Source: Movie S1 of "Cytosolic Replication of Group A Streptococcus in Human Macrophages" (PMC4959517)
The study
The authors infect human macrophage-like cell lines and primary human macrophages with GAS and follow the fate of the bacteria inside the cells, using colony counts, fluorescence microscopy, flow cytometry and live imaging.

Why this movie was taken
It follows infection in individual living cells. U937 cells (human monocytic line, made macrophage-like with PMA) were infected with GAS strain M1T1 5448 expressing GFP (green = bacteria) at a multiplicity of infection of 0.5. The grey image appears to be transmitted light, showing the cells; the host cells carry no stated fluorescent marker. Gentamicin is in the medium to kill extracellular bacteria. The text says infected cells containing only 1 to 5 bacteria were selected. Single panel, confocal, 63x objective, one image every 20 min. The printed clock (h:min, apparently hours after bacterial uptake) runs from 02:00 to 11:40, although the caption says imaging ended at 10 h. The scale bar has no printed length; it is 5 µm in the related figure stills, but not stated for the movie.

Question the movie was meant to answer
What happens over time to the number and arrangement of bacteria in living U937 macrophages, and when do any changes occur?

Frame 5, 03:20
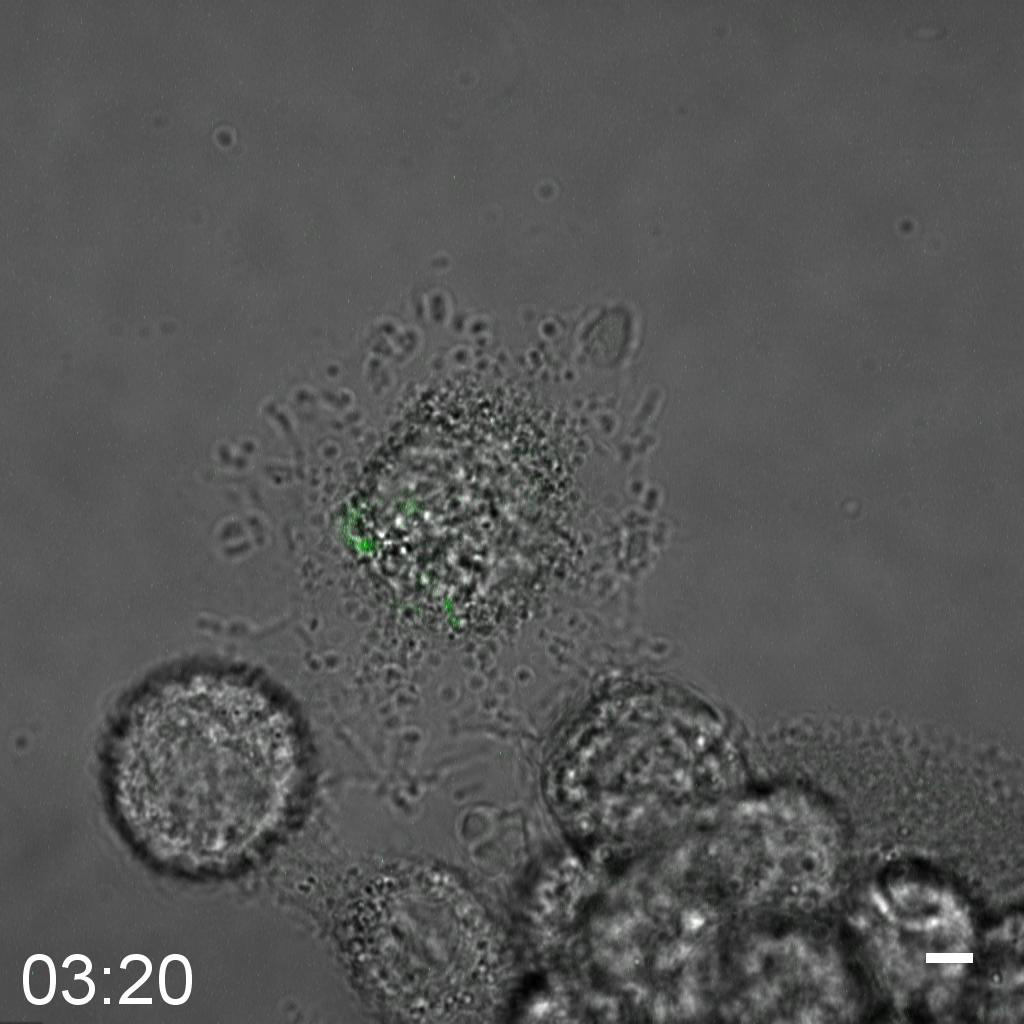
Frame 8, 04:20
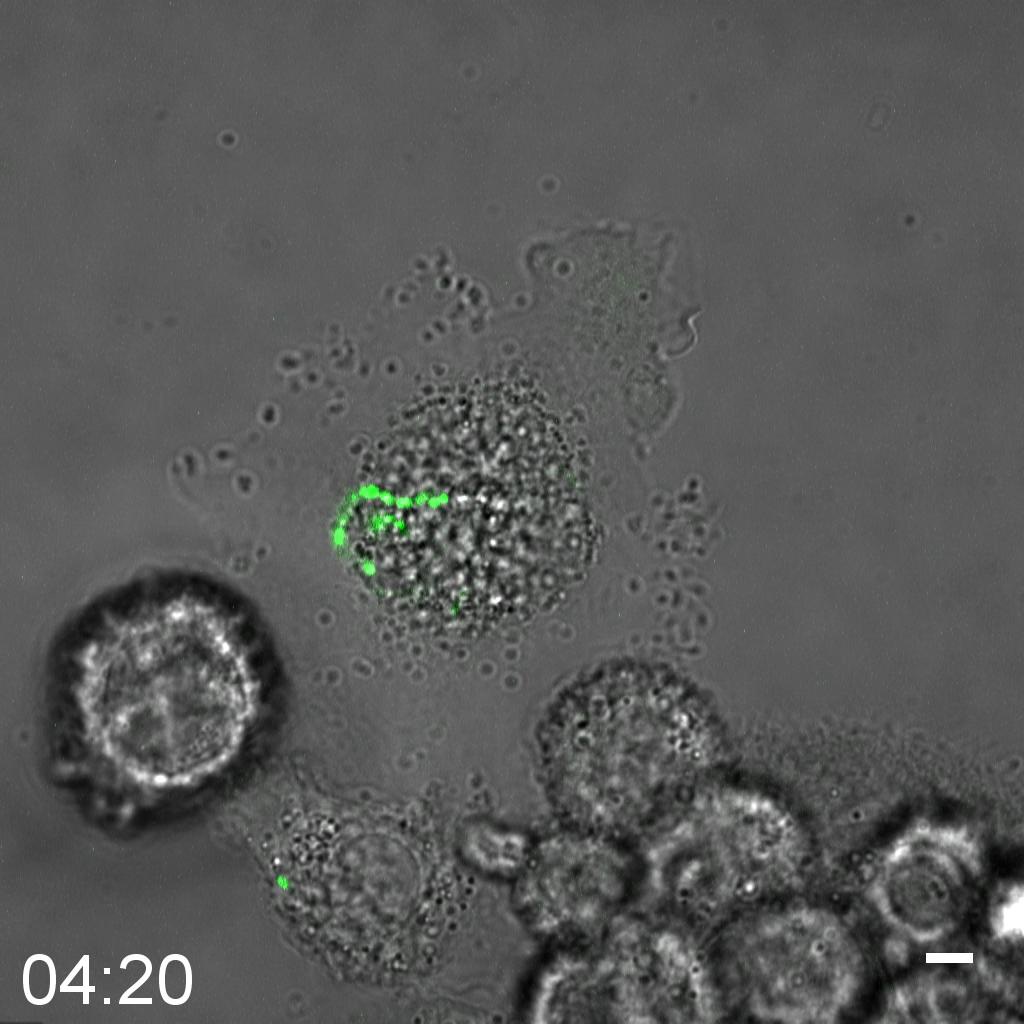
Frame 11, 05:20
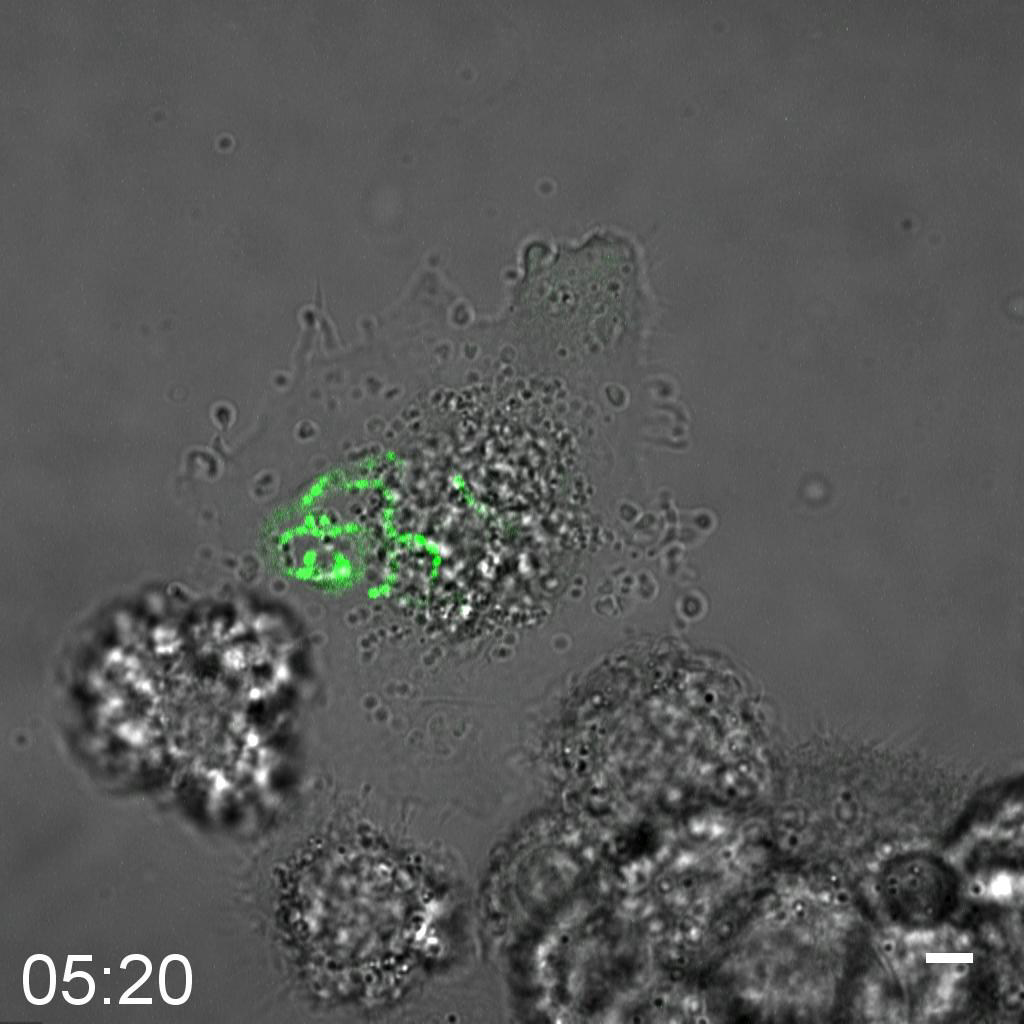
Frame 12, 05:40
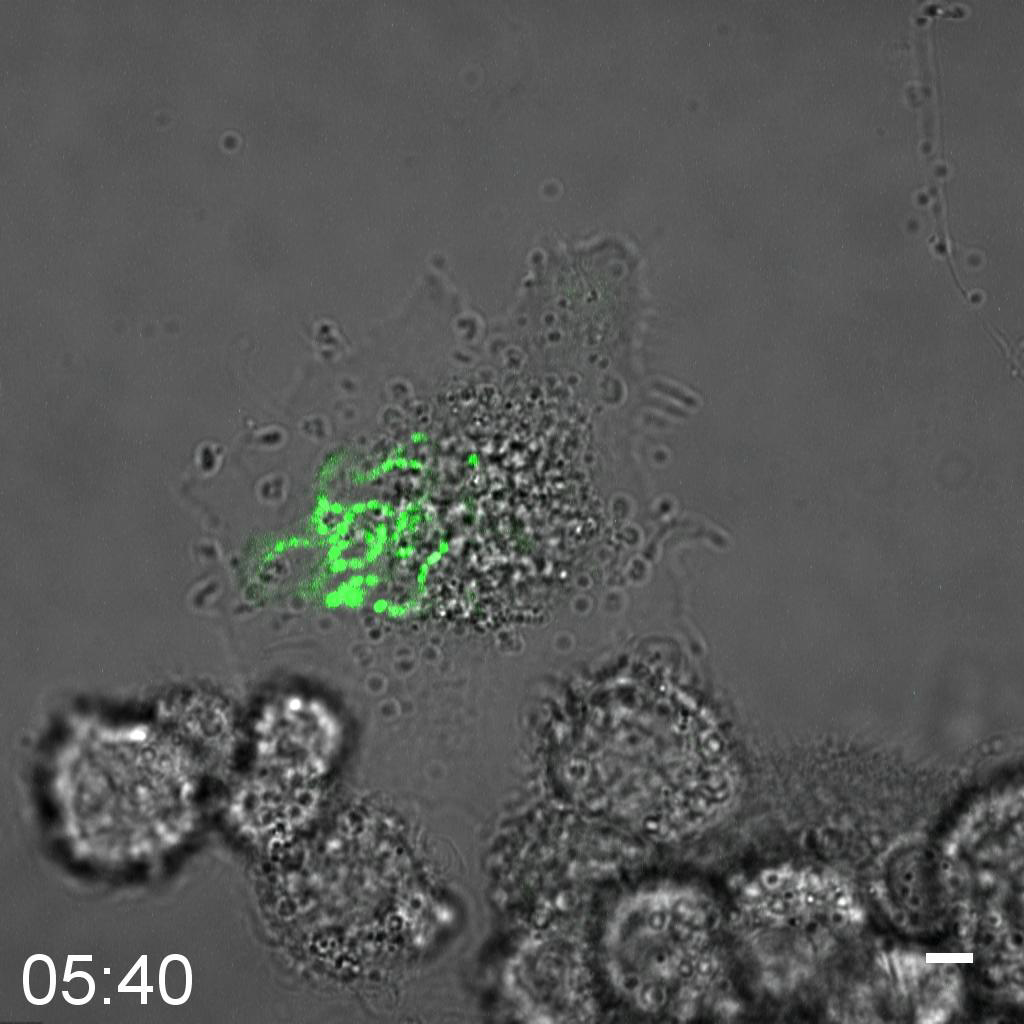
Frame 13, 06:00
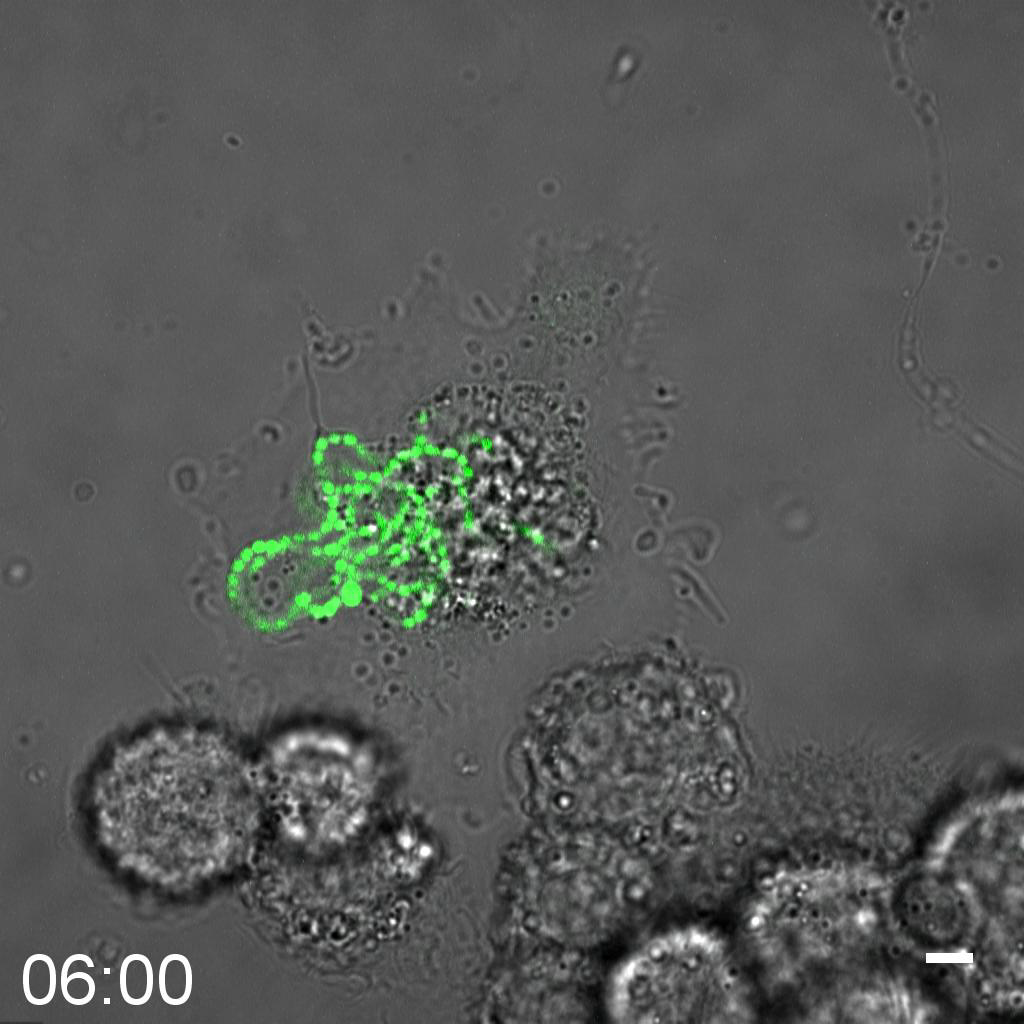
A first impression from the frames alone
Delayed growth from one intracellular site while sister sites stay static. Frames: five or so GFP sites at 02:00 give no sign of net growth until 03:20. One edge site then becomes a closed curl at 03:40, a beaded chain by 04:20 and many looping chains by 06:00. The weaker groups elsewhere give no comparable growth. Knowledge: streptococci lengthen as chains when they divide, and streptolysin O can damage phagosomes. Inference: fate may be decided per vacuole by a rare event such as one phagosome breaking, so one founder group could produce most of the burden. The curl could be a chain bent inside a vacuole before release. Several groups merging at one edge could give the same picture, since sites moved between frames.

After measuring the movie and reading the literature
Few of a macrophage's streptococci may found the outgrowth
In one filmed macrophage, two of about seven visible groups of streptococci appear to feed the later chain network and one dim group shows no growth in the imaged plane, but the other four or five cannot be followed, and the apparent waiting period before growth is confounded by loss of focus.

What cannot be tested comes first: this is one cell in one plane, without a membrane marker, z-stack or second bacterial colour. Founder identity and vacuole rupture are therefore not shown.

The question is whether one intracellular site of group A streptococci produces a macrophage's whole burden after a delay, while sister sites stay static. Of 7-8 green objects at 02:00, 2 appear to feed the later network, 1 shows no growth, and 4-5 cannot be followed.

The edge object can be followed from a short pair at 02:20 to a crescent at 03:00, a curl at 03:40 and a beaded chain at 04:20. The cluster containing it holds half of the in-plane GFP at 03:00 and over 90% from 04:00. GFP then doubles about every 41 min. One dim lower site does not lengthen steadily between 03:20 and 05:00. As a control, the growing edge cluster was dimmed and blurred to match; its growth was still measured, so dimness alone does not explain the lower site. Growth out of the plane still could.

Running the growth rate back to 02:00 predicts about 1-4 peaks, not the 17 seen. That suits a few founders. It equally suits a pause of about two hours in all bacteria, so the totals decide nothing alone.

Three parts of the finding fail. The delay until 03:20 is largely a focus effect: that frame has no bright pixel, and one constant-length doublet swings threefold in brightness. The edge object has lengthened by 03:00. Nor is there a single source: a second object, 6-10 µm away, appears to join by 04:20. Finally, the bright top and bottom groups leave the plane and are not seen to remain static.

Movie S2 contains no sister sites. Its single galectin-3-positive focus grows at once, doubling in 37-40 min, which makes rupture a plausible trigger but untested in Movie S1. Its chains also become visible without GFP, so missing green is weak evidence.

The paper shows this cell in Fig 1F without tracking sites, states that some bacteria fail to rupture the vacuole and replicate, and shows vacuolar cocci beside a cytosolic mass in Fig 5A. For Listeria, two-colour infection has already shown independent fates inside one macrophage (PMC10478088). What remains new is a single time-resolved GAS example, of modest interest. Two-colour GAS with z-stacks and a galectin-3 marker would decide it.

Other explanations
1. Several sites grow, gather and merge (~25%). For: a second site appears to join by 04:20; the cell body contracts; the right-hand chain may be a third. Against: the edge crescent itself lengthens; the lower site stays apart to 05:00.
2. Focus loss explains the lag and the apparently static or lost sites while most sites grow (~20% as the full account; very likely for the lag itself). For: GFP dip 02:40-03:20; Movie S2 shows long chains in transmitted light without GFP. Against: dimming and blurring a growing site does not remove its growth, though leaving the plane would.
3. Shared lag of about 2 h at all sites: fits the totals; the edge object lengthening by 03:00 speaks against it. Included in rivals 1-2.
4. Dim sites dead or losing GFP: compatible with the main account, not distinguishable.
5. Curl bent inside an intact vacuole before release: untested; ~61 px (~6.5 µm if the bar is 5 µm) fits a bag or a free bending chain.
6. Extracellular growth (<5%): gentamicin present, chains within the cell outline early.

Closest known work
NEAREST: PMC10478088 (opened). Listeria in macrophages, two-colour co-infection: only a subset replicates, and fates in the same host cell are independent (both replicate 0.029 seen, 0.036 expected). Same conclusion, properly tested; it also reports cytoplasmic bacteria that do not replicate, so escape alone is not enough. Differs: species.
PMC4959517 (source, opened): partial rupture and cytosolic growth of GAS; no founder accounting in time.
PMC6062133 (opened): variable pneumolysin gives different fates of individual pneumococci in endothelial cells, ending mostly in degradation, not outgrowth.
PMC5632677 (opened): review; ~10% of vacuolar Salmonella reach the epithelial cytosol and hyper-replicate; both populations co-exist in some cells. PMC3374820 (opened in passages): live imaging of hyper-replication.
PMC11237432 (opened): GAS in THP-1 persists without replication.
PMC3961388 (abstract only): single-cell bottleneck in pneumococcal bacteraemia, animal scale.
LEFT AS NEW: only the time-resolved, same-cell GAS example, in one cell.

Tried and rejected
Reading the 02:00-03:20 GFP fall as killing: unsafe, since the same doublet changes threefold in brightness at constant length. Estimating lag from total GFP: confounded by focus. Fixed ROIs for all sites: right and lower-left ROIs are invaded by the network from 05:20-06:00, so only the 03:00-05:00 lower series was used. Transmitted-light sharpness: did not flag frame 5, so defocus there is judged from GFP peak height only. Repeated frames: none. Scale: bar 47 px, ~9.4 px/µm only if it is 5 µm. After 07:00 the cell changes shape and plane; not used. Movie S2 GFP falls after 03:40 (1880, 1299 px) while chains remain visible in transmitted light, another warning about counting GFP in one plane.

